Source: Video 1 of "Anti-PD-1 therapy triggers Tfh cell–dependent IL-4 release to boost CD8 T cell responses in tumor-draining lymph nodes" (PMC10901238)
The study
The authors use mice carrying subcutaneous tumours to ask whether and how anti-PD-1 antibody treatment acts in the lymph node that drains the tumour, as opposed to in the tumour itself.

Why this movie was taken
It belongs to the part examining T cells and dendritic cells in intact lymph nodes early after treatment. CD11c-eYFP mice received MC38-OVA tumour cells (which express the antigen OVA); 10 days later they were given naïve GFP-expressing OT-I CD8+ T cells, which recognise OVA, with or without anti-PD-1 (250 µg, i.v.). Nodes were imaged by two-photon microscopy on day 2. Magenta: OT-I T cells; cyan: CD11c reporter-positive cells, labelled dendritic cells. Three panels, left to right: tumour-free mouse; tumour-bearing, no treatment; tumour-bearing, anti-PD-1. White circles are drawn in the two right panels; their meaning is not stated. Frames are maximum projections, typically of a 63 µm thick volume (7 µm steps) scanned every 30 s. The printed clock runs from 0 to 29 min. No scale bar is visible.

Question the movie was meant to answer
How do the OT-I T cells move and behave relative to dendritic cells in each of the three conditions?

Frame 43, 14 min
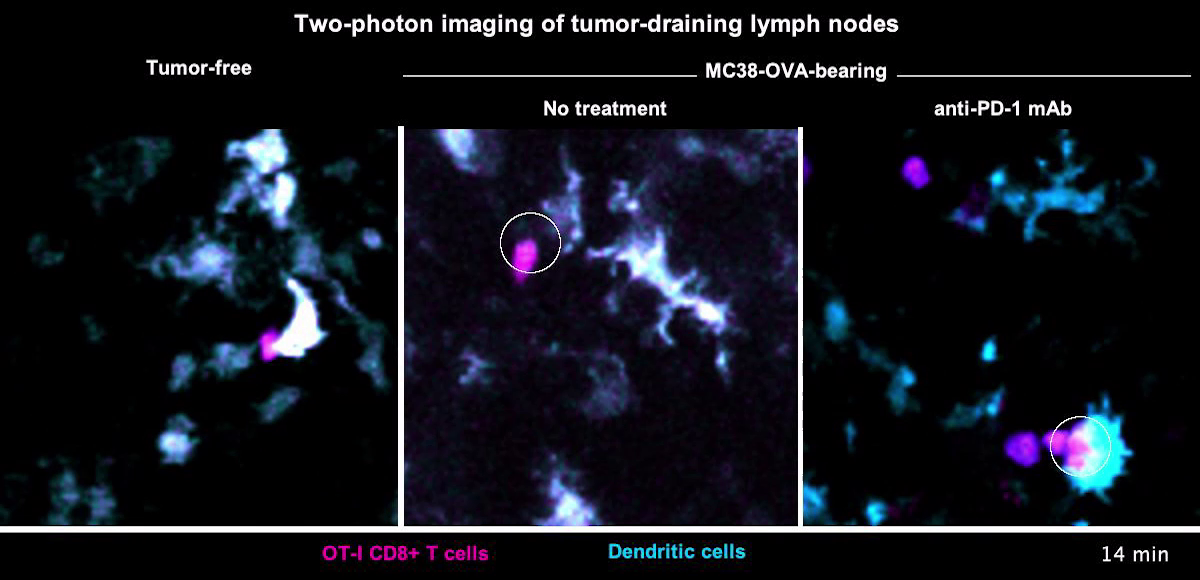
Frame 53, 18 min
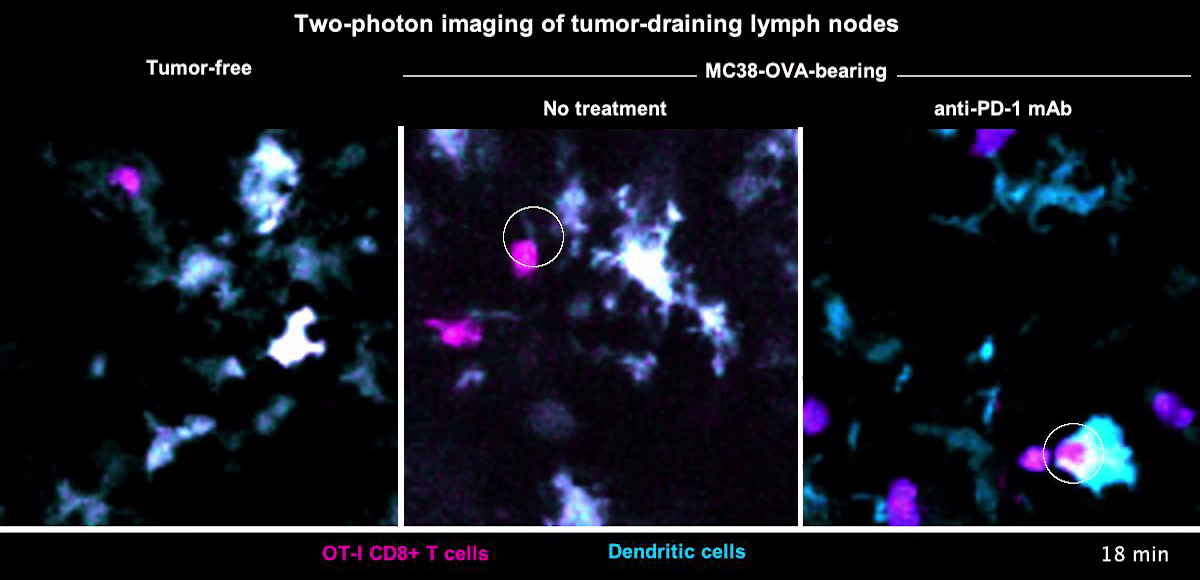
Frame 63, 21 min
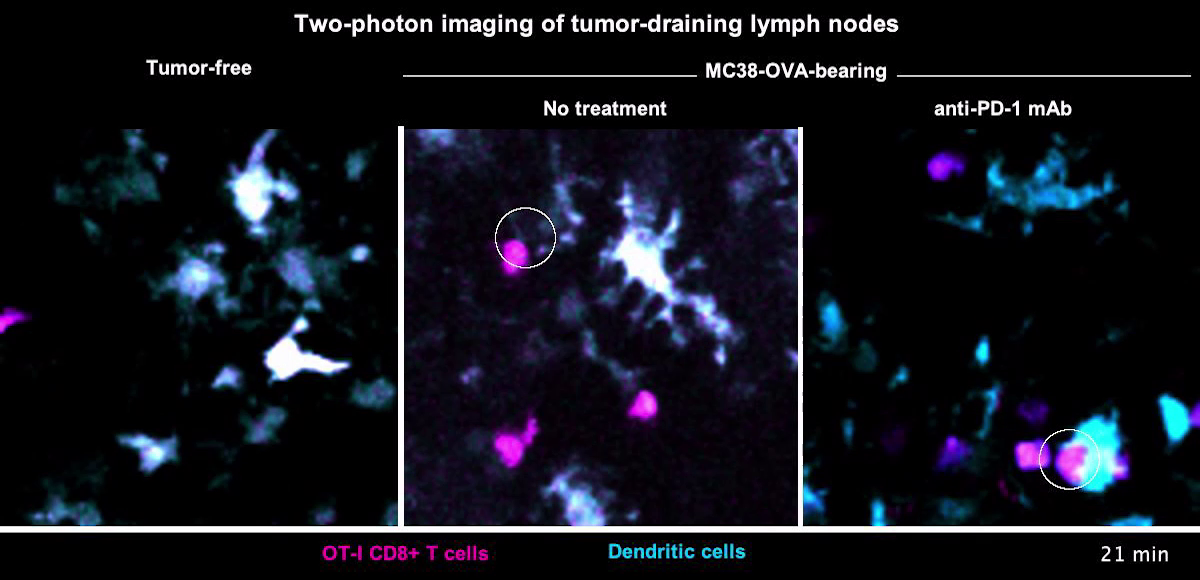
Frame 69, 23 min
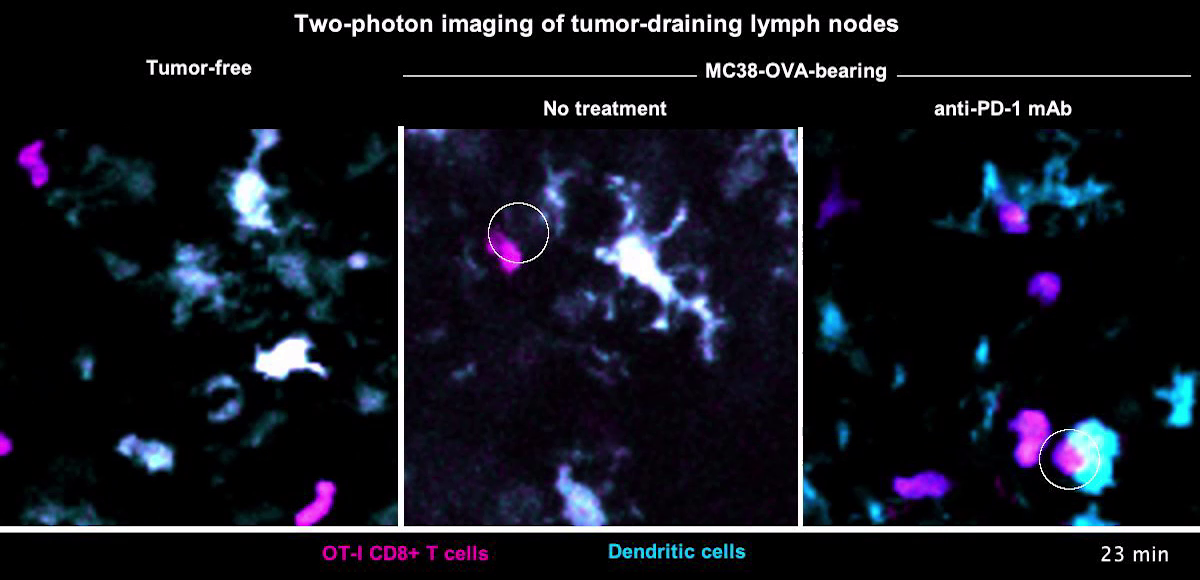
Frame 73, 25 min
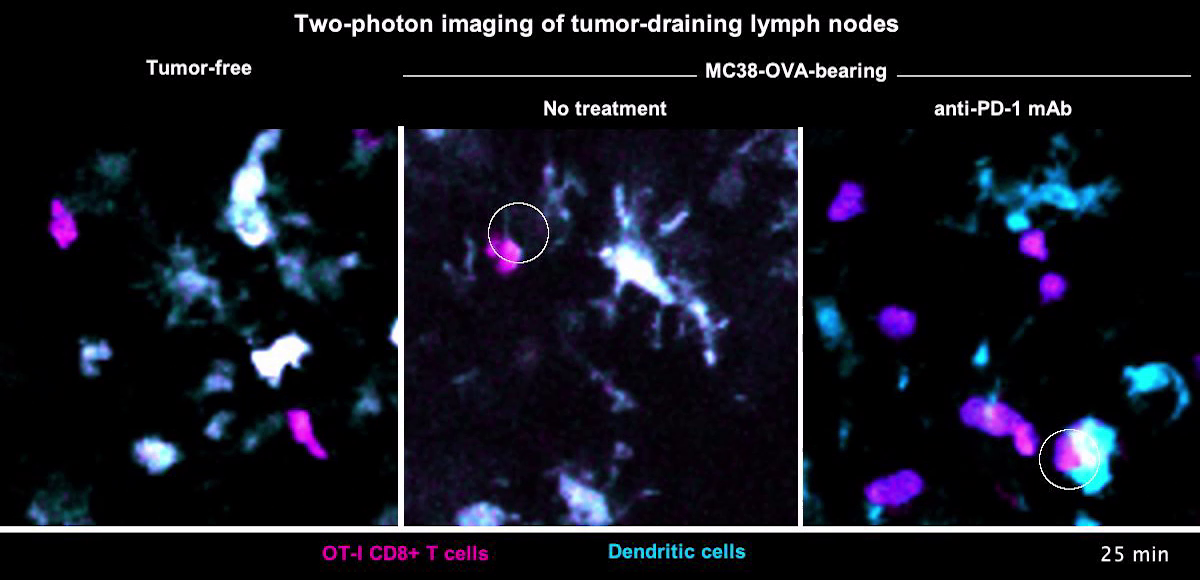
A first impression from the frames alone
Some treated OT-I cells pause for minutes away from any bright CD11c cell. Seen: one OT-I cell stays within about its own diameter beside, but clear of, the branched dendritic cell from about 11 to 16 min. Another does the same near the field border from about 24 to 29 min, while other OT-I cells nearby move. The notes treat uncircled treated cells as scanners and describe only one of them lingering, beside a small CD11c-positive structure. Known: T cells can be held by CD11c-negative or reporter-dim presenting cells and by stroma, and recently activated T cells can slow down without contact. Inference: the treated node may contain an arrested pool that a CD11c-contact readout misses, as may the untreated circled cell. Intrinsic pausing or a partner outside the imaged depth would look similar.

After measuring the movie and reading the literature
Two treated T cells slow between dendritic cells
In the one drug-treated lymph node shown, 2 of 10 tracked roaming T cells linger for about 3.5 and 4.5 minutes away from any bright dendritic cell, but they creep rather than stop, and the movie cannot tell a pause from a hidden partner.

T cells searching a lymph node move fast and stop when a presenting cell shows them their antigen. The first reader saw two treated OT-I cells lingering away from any bright CD11c cell and suggested an arrested pool that a contact count would miss. The tests that would settle this, 3D tracks, replicate nodes and staining for other presenting cells, cannot be run on this file.

The lingering is real but shorter and looser than described: 2 of 10 treated non-contact tracks, against 0 of 5 tumour-free and 0 of 3 untreated, which is not a significant difference. The cell beside the branched dendritic cell is still travelling at 11-12 minutes. It slows from about 13 to 15.5 minutes, then fades, probably in depth. A dim CD11c object touches it only at the end. The border cell is cleaner: 4.5 minutes within half its diameter, at least 77 pixels from bright CD11c, with nothing dim beside it. It still creeps at about 4 µm/min on an inferred scale. Neither cell is arrested; truly bound cells score 10.5 and 19.5 minutes by the same measure.

The likeliest reading is that these are slow-tail members of a slower roaming population. Treated non-contact tracks move less per step than tumour-free ones, and walks simulated from the other treated tracks give such pauses in 16% and 3% of cases. But this support thins when contact is defined strictly: beyond 40 pixels from CD11c, three tracks remain per side and the difference is not significant. There is no long, far, treated track that fails to pause.

A hidden partner therefore stays open. The treated panel is clipped to black. In the unclipped untreated panel, the circled T cell stays put although the bright dendritic cell separates from it and only faint wisps reach it, which partly supports the first reader's side remark.

The paper plots contact density and size of contacting cells, not speed or pausing. Slowing in reactive nodes without stopping is known from Toxoplasma and virus models, and contact-free pauses from calcium imaging. What remains new is the anti-PD-1 setting, in two cells of one node. No antibody effect is shown. Re-tracking non-contact cells in 3D in the authors' existing 7-12 movies, unclipped, would decide it.

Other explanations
1. Reporter-dim or CD11c-negative partner, or stroma, holds the cells (about 25%). For: treated-panel green is clipped (80% of pixels at 3 or less, 23% in untreated), so faint processes are lost; in the unclipped untreated panel a stationary T cell is reached only by faint wisps for much of the movie. Against: cell 1 slowed before its dim neighbour touched it and left right after; nothing visible touches cell 2; neither is truly stationary.
2. Motion in depth, or a partner outside the slab (about 15%). For: maximum projection, 7 µm steps; cell 1 vanishes at f47-49. Against: both hold stable area and brightness during the slow period.
3. Pre-mitotic rounding (about 5%). For: cell 2 rounds at f84-86. Against: no division seen.
4. Drift, repeated frames, identity swaps (about 5%). Against: tiny drift, duplicates removed, continuous tracks.

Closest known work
Nearest: PMC2700268 (passages opened), OT-I GFP cells in Toxoplasma-reactive nodes. Same: OT-I slow in reactive nodes; without cognate antigen this is a shift to slower movers rather than stopped cells. Differs: infection, no PD-1 blockade.
PMC6743022 (passages opened), virus-draining nodes. Same: antigen-specific and control T cells slow; low motility is stated not to imply APC contact, and CD11c-YFP became low to undetectable after high-dose infection. Differs: no tumour or blockade.
PMC5747518 (passages opened): spontaneous calcium-linked T cell pauses without extrinsic contact or antigen. Differs: steady state.
PMC8465463 (review, passages opened): T cells leave DCs after priming and migrate again; anti-PD-1 restored arrest in a tolerance model.
Left as new: only the setting, two pausing cells away from visible CD11c in one anti-PD-1-treated tumour-draining node. No paper returned by the searches reports it.

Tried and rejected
A low-threshold CD11c distance gave false zeros from green signal inside T cells, so masked distance and ring intensity were used. The first segmentation counted DCs as T cells; the second still gave DC fragments in the untreated panel, so size and non-contact filters were added. Those filters were then varied for distance and border: cells 1 and 2 stay as the only long pauses at every setting, but the panel-wide slowdown loses support at strict settings. Drift, duplicate frames and identity swaps do not explain the pauses. A claim that all treated roaming cells are slowed by the antibody was dropped: one node, 3 short untreated tracks.

